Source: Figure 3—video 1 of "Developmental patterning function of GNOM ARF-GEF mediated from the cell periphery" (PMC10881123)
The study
GN is a regulator of ARF small GTPases, needed for plant developmental patterning. Earlier work placed it at the Golgi apparatus and the plasma membrane, and proposed a role in clathrin-mediated endocytosis. The authors examine where in the cell GN acts and test that proposal, using live imaging of Arabidopsis thaliana seedlings.

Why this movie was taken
It is one channel of a two-colour recording of a double marker line expressing GN-GFP (GN promoter) and CLC-mKO (clathrin light chain, 35S promoter). This file shows only the green channel, GN-GFP, displayed in greyscale; clathrin is not shown here. The tissue is the epidermis of the early elongation zone of a seedling root, in an excised root tip, with no drug treatment stated. Imaging is TIRF, which favours signal at the plasma membrane and in the cytoplasm just beneath it. The channels were taken sequentially, 200 ms exposure each; one frame per second, clock 00:01 to 01:40 (min:s). Single panel, scale bar 2 µm.

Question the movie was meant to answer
How is GN-GFP distributed at and just under the cell surface, and how does its signal behave over time, for comparison with clathrin in the other channel?

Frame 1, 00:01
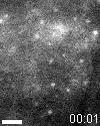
GNOM is acting at the outer cortex of a root epidermal cell, where plasma membrane, a thin layer of cytoplasm and passing organelles lie within reach of TIRF. As an ARF-GEF, GNOM swaps GDP for GTP on ARF GTPases; active ARFs then insert into membranes and recruit coats and other trafficking effectors. Large ARF-GEFs of this kind generally cycle between cytosol and membrane, so GN-GFP can report both a soluble pool and membrane-bound sites. Earlier work placed GNOM at the Golgi and the plasma membrane and proposed a role in clathrin-mediated endocytosis. If it worked within coated pits, its foci should appear and vanish with them; clathrin is not shown here, so this channel offers only GNOM's distribution and persistence.

At the start, GN-GFP is concentrated in roughly a dozen or more compact foci, scattered sparsely and unequal in brightness, each close to the resolution limit. They are probably membrane-associated GNOM assemblies at or just beneath the surface. Between them lies a diffuse signal, perhaps cytosolic GNOM plus autofluorescence. One hazy patch about 2 µm across lacks a focus's sharp outline and may be a Golgi body or thicker cytoplasm slightly deeper. A single frame cannot show which foci are stable.

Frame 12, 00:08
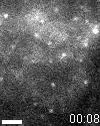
GN-GFP is now separating into two behaviours: foci that hold their place, and hazy signal that moves past them. Most foci from the first frame are still at the same sites 7 s later, shifting little if at all, so these GNOM assemblies are probably tethered to the plasma membrane or something fixed against it. Their brightness varies. One faint central focus brightens by 00:03 and stays bright, another near the cell's dim margin strengthens by 00:07, and one lower focus is gone by 00:02. GNOM could be joining and leaving these sites, though small changes in depth would look similar.

The hazy patch stays near its first position until about 00:06 and has thinned by 00:07, and the brightest haze lies about 2.5 µm away by 00:08. Such mobility suggests a Golgi body or cytoplasm streaming beneath the surface, though a second body may have arrived. Near the margin, extra signal appears beside the brightest focus and becomes unresolved from it by 00:05, perhaps a passing organelle.

Plant clathrin-coated pits typically last tens of seconds, so 7 s of persistence does not yet distinguish these foci from pits.

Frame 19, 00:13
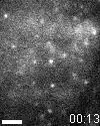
GN-GFP again splits into a fixed and a mobile pool, and the mobile one now shows a direction. A diffuse patch drifts about 1.5 µm toward the cell's dim margin in 5 s, its haze reaching the bright marginal focus, while the foci along its way keep their positions. Roughly 0.3 µm/s fits a Golgi body or other GNOM-bearing compartment carried along by actin-myosin transport beneath the membrane, as known in plant cells, though this channel cannot identify it. A brief flare over the weak foci just below the marginal one, at 00:12, may be a second such compartment. Another patch, farther from the margin, fades after 00:10 and may be sinking out of TIRF range. The extra signal beside the marginal focus separates as its own spot at 00:09 and is gone by 00:10, supporting a transient visitor.

Among the fixed foci, one faint central site strengthens from 00:09 and stays bright, perhaps recruiting more GNOM. Another, closer to the hazy region, weakens after 00:09. Others dim and recover in place, so occupancy or depth fluctuates while the site persists. Several have now lasted 12 s, still within a clathrin pit's lifetime.

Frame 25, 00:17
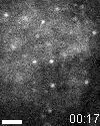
GNOM's mobile pool now changes course while its fixed sites stay put. The haze that had reached the marginal focus pulls away from 00:14, spreads along the cell's dim margin by 00:15, and by 00:17 forms an elongated band about 2 µm from where it was. The bright marginal focus stays behind as a compact spot, so the two were only overlapping. This turning and reshaping weakens my earlier reading of one compartment carried in one direction. Streaming cytoplasm containing soluble GNOM, with or without Golgi bodies, now seems at least as likely.

Occupancy keeps changing at fixed sites. One upper focus nearly vanishes at 00:16, then returns sharp and bright at 00:17 in almost the same place, probably by recruiting GNOM again or by moving closer to the membrane. A left-central focus, just over 1.5 µm from the bright central one, strengthens over these 4 s. The weak foci just below the marginal one are still visible at 00:15 but have faded by 00:17. Several others have persisted for 16 s, which still cannot exclude clathrin pits.

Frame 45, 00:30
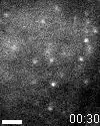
GNOM now builds up at sites that had been weak, while most established foci hold on. Near the cell's dim margin, an upper site flickers, is lost at 00:22, then climbs from 00:27 and is among the brightest foci by 00:30. A second, about 2 µm below it and occupied since the start, had nearly faded by 00:19 and regains strength from 00:20, also ending bright. This gain over about 10 s probably reflects GNOM recruitment, or membrane-bound structures settling closer to the surface. Nearby haze gathers at 00:19, disperses, then condenses at 00:28 and 00:29 into a compact bright body between the two foci, which has largely gone by 00:30. Both foci outlast this body, probably a passing organelle, so they are not simply passing cytoplasm or Golgi.

Other sites are short-lived: an upper central focus holds until 00:24 and is lost by 00:26, and a weak upper site flares only from 00:22 to 00:24. Most foci from 00:17 remain within about 0.2 µm, some dimmer. Survivors from the start approach 30 s. Reported mean lifetimes of plant endocytic proteins range from about 10 to 20 s in root tips [PMC5401915] to about 45 s [PMC8691179], so 30 s is not decisive, but so many lasting together hints at slower turnover.

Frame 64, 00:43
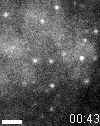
GNOM's gains and losses are local: neighbouring sites now change in opposite directions. Of the two foci that were bright near the cell's dim margin at 00:30, the upper fades by 00:32, is nearly lost at 00:34, and is back at 00:35 within about 0.1 µm of its old place, then keeps fluctuating. The lower, about 2 µm away, persists and is the brightest focus by 00:43. A whole-field focus shift could not do both, so GNOM probably exchanges at individual sites, or single structures move in depth. A return so close to the original position fits a lasting platform, though a new assembly nearby is possible.

A new site also becomes occupied: just over 1 µm outside the lower focus, toward the margin, no focus was resolved before, but a weak one is there from 00:32 and stays. Two weaker foci, at the top and left of centre, strengthen over several seconds and stay bright, while one low near the margin peaks at 00:36 to 00:38 and then weakens. Others are brief: one upper focus shows only around 00:39. A central haze gathers by 00:37 and has dispersed by 00:43, as expected of the mobile pool.

About ten foci span these 13 s, and survivors from the start now exceed 40 s, strengthening the case for turnover slower than a typical pit's.

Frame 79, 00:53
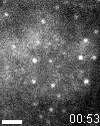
GNOM's sites return in place, which favours lasting platforms, but part of this interval's dimming is shared and probably not exchange. From 00:46 most foci weaken, including the otherwise steady central lower one, and at 00:49 about two thirds jump together, as a slight change of focus or contact would produce. The low marginal site shows this most strongly, weak until 00:48 and bright from 00:49.

Other changes are local. The central focus drops out at 00:49, just as the others recover, and is faintly back in place by 00:53. The upper focus near the cell's dim margin, already lost and regained once, recovers later, bright from 00:51 within about 0.1 µm of its 00:43 position, and a lower-left site goes from barely visible to distinct by 00:51. Meanwhile the top focus declines. Repeated pit formation at a shared hotspot could look similar to such refilling.

Mobile haze surrounds the upper central focus at 00:45 and the recovering marginal focus at 00:51. Both foci stay distinct after it thins, so it did not simply add background. It may supply GNOM, but the overlap could be chance.

Most established foci hold their positions for these 10 s, and survivors from the start now exceed 50 s, some with interruptions.

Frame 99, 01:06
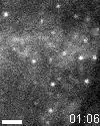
GNOM sites now diverge in stability: some stay occupied while others empty and refill in place. Two foci, one central below and the brightest near the cell's dim margin, stay strong for all 13 s. The latter's outer neighbour, just over 1 µm away, drops at 00:56 and is bright again at 01:06. The lower marginal focus weakens at 00:58, fluctuates, then returns, and the left-central one fades by 01:04 and partly recovers. All three return within about 0.1 µm, again favouring lasting platforms. Because many foci recover together at 01:06, a slight focus change probably contributes, but the steady foci and the concurrent weakening of an upper central one argue against it as the whole cause.

One lower-left site stays distinct until 00:57 and is essentially gone by 01:00, probably by net GNOM release or inward movement. Another below centre peaks at 00:54 and 00:55 and then fades. Two upper central sites are occupied for only about 10 to 15 s each, within a pit's lifetime. The focus near the margin that was brightest when the movie began falls to roughly half. The mobile haze spreads into a broad band without carrying the fixed foci along. Survivors now exceed a minute, longer than most plant clathrin pits.

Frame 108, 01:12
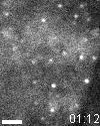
GNOM still turns over site by site, and its mobile pool now includes a compact body that passes through the fixed sites. A bright patch about 1 µm across appears at 01:10 between the central-right focus and the bright marginal one. It overlaps the central-right site at 01:11 and has gone by 01:12, leaving that focus weak but in place. Its size and brief stay suit a Golgi body or other GNOM-bearing compartment skimming the membrane better than evenly spread cytosol, although this channel cannot identify it.

Neighbours again diverge: the left-central focus drops from 01:08 and stays faint, while one less than 2 µm away strengthens by 01:11. The upper-left focus, bright for most of the interval, weakens at the end, and a faint site near the top emerges from 01:10. This favours local exchange or depth change over a focus shift.

Several persistent foci creep by 0.1 to 0.2 µm while the lower marginal one barely moves, so their anchoring probably allows slight movement. Survivors now exceed 70 s.

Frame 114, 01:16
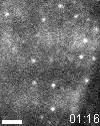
GNOM redistributes among fixed sites within a few seconds, and one neighbouring pair reverses its earlier change. The left-central focus, faint at 01:12, is clear from 01:14, while the site less than 2 µm away that had strengthened by 01:11 drops at 01:13 and is almost gone by 01:16. The central-right focus also fades at 01:14 and is lost by 01:15. Opposite changes so close together again favour local GNOM exchange or single structures moving in depth over a focus shift.

The largest gain is at the upper marginal site, which has emptied and refilled before: a weak spot inside the mobile haze becomes a compact, bright focus at 01:13 and holds its place to 01:16, within about 0.1 µm of its earlier position. GNOM is probably returning to the same platform, but the haze persists around it, so a pausing GNOM-bearing body remains possible. The lower marginal focus dims slightly from 01:14 but stays bright.

Survivors from the start now exceed 75 s.

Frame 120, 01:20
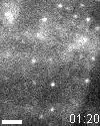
One of GNOM's longest-lived sites now empties within seconds, showing that even apparently stable platforms lose their signal. The inner marginal focus weakens stepwise from 01:17 and is barely visible by 01:20, while its outer neighbour, just over 1 µm away, holds on. GNOM is probably leaving that site, or the structure carrying it is moving inward. The lower-left site also fades, whereas the left-central focus stays bright. A faint focus near the upper margin strengthens from 01:18, and a weak site emerges above it, so losses and gains again stay local.

The mobile pool surges, and diffuse signal rises over much of the cell surface. A haze over 1 µm across spreads onto the upper-left focus. At 01:18 a compact body about 1 µm across appears beside the former central-right site, and by 01:20 an elongated band runs from there to the upper marginal focus that brightened at 01:13, about 2 µm away. That focus dims by 01:18 and is unresolved within the band at 01:20, so it may be emptied or only hidden. The course suggests a GNOM-bearing organelle moving in streaming cytoplasm. Remaining survivors now near 80 s.

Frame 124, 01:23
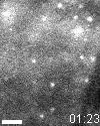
GNOM refills the marginal site it had just vacated. The focus barely visible at 01:20 reappears at 01:21 and is bright by 01:23, within about 0.1 µm of its former place. Its outer neighbour does the opposite, dimming for a second at 01:21 and bright again at 01:22, so the two are not changing with focus. At the inner site the anchor probably remained while GNOM left and rebound, or the structure moved briefly inward. No haze covered the site as it recovered, so passing cytoplasm does not explain its return.

The mobile pool meanwhile condenses. The elongated band resolves at 01:21 into a patch and the upper marginal focus beside it, becomes a compact, bright body about 1 µm across at 01:22, then shifts roughly 0.5 µm in the next second and turns more diffuse. That suggests a Golgi body or similar compartment rising close to the membrane and moving on, though locally thickened cytoplasm is possible. A faint spot stays behind, possibly the site that brightened at 01:13.

The two lowest foci change oppositely, one weakening and the other strengthening at 01:23, while the central lower focus holds.

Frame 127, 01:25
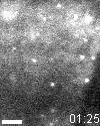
GNOM's mobile body travels on toward the upper margin while broadening. Its centre moves about another 0.5 µm by 01:24, and by 01:25 the signal has thinned at its old position while haze gathers around two fixed foci about 1 µm away. The outer one looks enlarged, but both occupy their earlier places, so this is more likely overlap than recruitment. Several seconds of movement on one course favour an organelle, perhaps a Golgi body, over haze forming and dissolving in place, while the spreading suggests that it sinks or that cytoplasm and other GNOM-bearing compartments move with it. A small spot beside the body's former position, not resolved at 01:24, is distinct again by 01:25.

Fixed sites still change individually. The lowest focus, which had just strengthened, is nearly gone by 01:25, and a weak site at the top margin is also lost. Meanwhile the lower marginal focus brightens from 01:24 with little haze over it, and the refilled marginal focus and central lower focus hold. GNOM exchange or local depth changes remain the best explanations.

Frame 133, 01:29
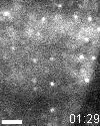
GNOM's mobile pool thins near the upper margin and uncovers fixed sites that it had blurred. The outer of the two foci there, enlarged at 01:25, is a compact spot by 01:27 in almost the same place as its haze shifts inward, and the upper-left patch likewise narrows to a compact focus. This supports overlap rather than recruitment. A spot at the top edge at 01:26 becomes diffuse a second later and is gone by 01:28, as expected of a passing compartment.

The left-central focus nearly disappears at 01:26 and returns in place at 01:27. A dropout this brief may reflect a small movement in depth rather than complete GNOM release and rebinding. Of the two lowest sites, one strengthens from 01:27 while the other is lost by 01:28, so changes remain local. The marginal pair, lower marginal and central lower foci hold throughout, although the outer one of the pair dims briefly at 01:28.

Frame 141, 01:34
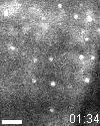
GNOM keeps refilling established sites while its mobile pool shifts to the upper-left part of the cell surface. The central focus is lost at 01:31 and 01:32, shows faintly at 01:33 and is clear by 01:34, within about 0.1 µm of its old place. The inner of the two foci near the upper margin and the outer one of the marginal pair also dim at 01:31 and recover. A slight focus change could contribute to this shared dip, but neighbouring foci stay bright, so local exchange or small movements in depth remain more likely.

Of two weak lower-left sites under 1 µm apart, the lower is gone by 01:31 while the upper sharpens by 01:33, again a local divergence.

Haze builds around the upper-left focus from 01:33, and another patch merges with the left-hand focus after 01:32, so their apparent growth is probably overlap with passing cytoplasm or organelles. The central lower and lower marginal foci hold; survivors from the start now exceed 90 s, some with interruptions.

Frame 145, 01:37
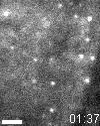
GNOM's mobile pool thins over the upper-left cell surface and leaves the fixed foci behind, confirming that their earlier growth was mostly overlap. The upper-left focus sits in broad haze until 01:35 and is compact by 01:37. The left-hand focus, drawn into a streak at 01:35, is a small spot again two seconds later, and the outer focus near the upper margin swells at 01:35 and then sharpens. None is carried along, so passing cytoplasm or organelles probably slid beneath anchored GNOM sites.

Fixed sites still change separately. The central focus, refilled only by 01:34, declines again to a faint blur, while its neighbour under 2 µm away emerges sharp from transient haze. The lower-left focus weakens from 01:36 as the lowest one brightens, which favours local GNOM exchange or depth changes over a focus shift. The marginal pair, lower marginal and central lower foci hold; survivors from the start now exceed 95 s, some with interruptions.

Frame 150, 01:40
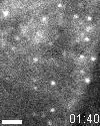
GNOM ends the recording still distributed between lasting surface sites and a mobile pool. Haze gathers again over the upper-left cell surface, forming two diffuse patches by 01:40. At its edge, the upper central site is blurred until 01:39 and compact and bright a second later, probably through GNOM recruitment or movement closer to the membrane. The left-hand focus is lost at 01:38 and weakly back in place from 01:39, while the inner focus near the upper margin and the lower central one dip at 01:39 and recover. A slight focus change may contribute to that shared dip, but the central lower focus stays bright.

The central focus, already fading, is gone. Of the lower-left pair, the upper sharpens and then fades as its neighbour about 0.7 µm away emerges, again a local change.

The marginal pair, lower marginal and central lower sites hold. Survival near 100 s, some with interruptions, argues against GNOM foci being single, typical clathrin pits, but only the clathrin channel can test whether pits form at or beside them.

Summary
GNOM, an ARF activator, occupies two pools at the cell surface: compact, nearly stationary foci, and diffuse signal moving among them. More than a dozen foci stood out at 00:01. Several sites persisted to 01:40, some with interruptions, including the central lower one and the inner marginal focus. Others appeared, faded or returned individually: marginal sites regained strength between 00:19 and 00:30, a new outer marginal site arose at 00:32 and lasted to the end with interruptions, and the inner marginal focus almost vanished at 01:20 but was bright again by 01:23. Neighbours often changed in opposite directions, so GNOM probably exchanges locally or its carriers move slightly in depth. Shared dimming before joint recoveries at 00:49 and 01:06 probably includes slight focus change.

The mobile pool gathered, turned and dispersed within seconds, especially from 00:08 to 00:17 and 01:18 to 01:37, probably as streaming cytoplasm and GNOM-bearing compartments. It passed over fixed foci without carrying them away. Diffuse signal rose by about a third from about 01:00 to 01:27, most near the upper margin, while the foci did not brighten in step; more cytoplasm near the surface or a change in contact could explain this. GNOM activity and ARF activation themselves were not visible.

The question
This movie answers the question for GNOM itself. GN-GFP's distribution is clear: sparse, near-resolution-limit foci over a diffuse, mobile background. Its dynamics are also clear in outline: comparing 00:01, 00:30, 01:12 and 01:40 shows the central lower and inner marginal foci at nearly the same places, while haze is rearranged (01:25 versus 01:40). Loss and return from 01:20 to 01:23 show fluctuating occupancy. Persistence near 100 s exceeds reported mean lifetimes of plant endocytic proteins, from about 10 to 20 s in root tips [PMC5401915] to about 45 s [PMC8691179], so single, typical clathrin pits are an unlikely explanation for the lasting foci.

This file cannot show colocalization, but the paired clathrin channel of the same cell can be compared. With the same tracking, sixteen GNOM tracks last over 40 s and no clathrin track does, and clathrin signal at the GNOM foci is close to that in their surroundings. This argues against pits, single or repeated, as the basis of the lasting foci. It does not by itself establish whether GNOM influences endocytosis.

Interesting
1. GNOM repeatedly refills the same sites, often within about 0.1 µm. A lasting scaffold could bind it reversibly. I am confident of the returns, but less of true exchange, because some returns are shared across the field. FRAP of single foci with a plasma membrane reference, or variable-angle TIRF, could separate binding from depth movement.

2. Many foci creep between 00:01 and 01:40, mostly the same way: upper ones by up to about 0.5 µm, lower ones by only 0.1 to 0.3 µm, and the outer marginal one moves inward. Because the shift is uneven, rigid sample drift alone cannot explain it. Growth, relaxation of the excised tissue or a change in contact could. Confidence in the shift is moderate, in its cause low. Wall fiducials, and plasmolysis to test wall attachment, would help.

3. Mobile GNOM slides past fixed foci, and sometimes condenses into bodies about 1 µm across (00:29, 01:10, 01:22). At 00:29, and along the path from 01:18 to 01:25, a large clathrin-rich body occupies the same place in the paired channel, so this GNOM may ride on a Golgi body with its trans-Golgi network. Crosstalk between channels is not excluded, although a separate root recording of GN-GFP also shows foci and haze. Confidence is high for movement, moderate for an organelle, low for supply to the foci. Golgi and trans-Golgi markers, actin disruption and photoconversion of the mobile pool could test this.

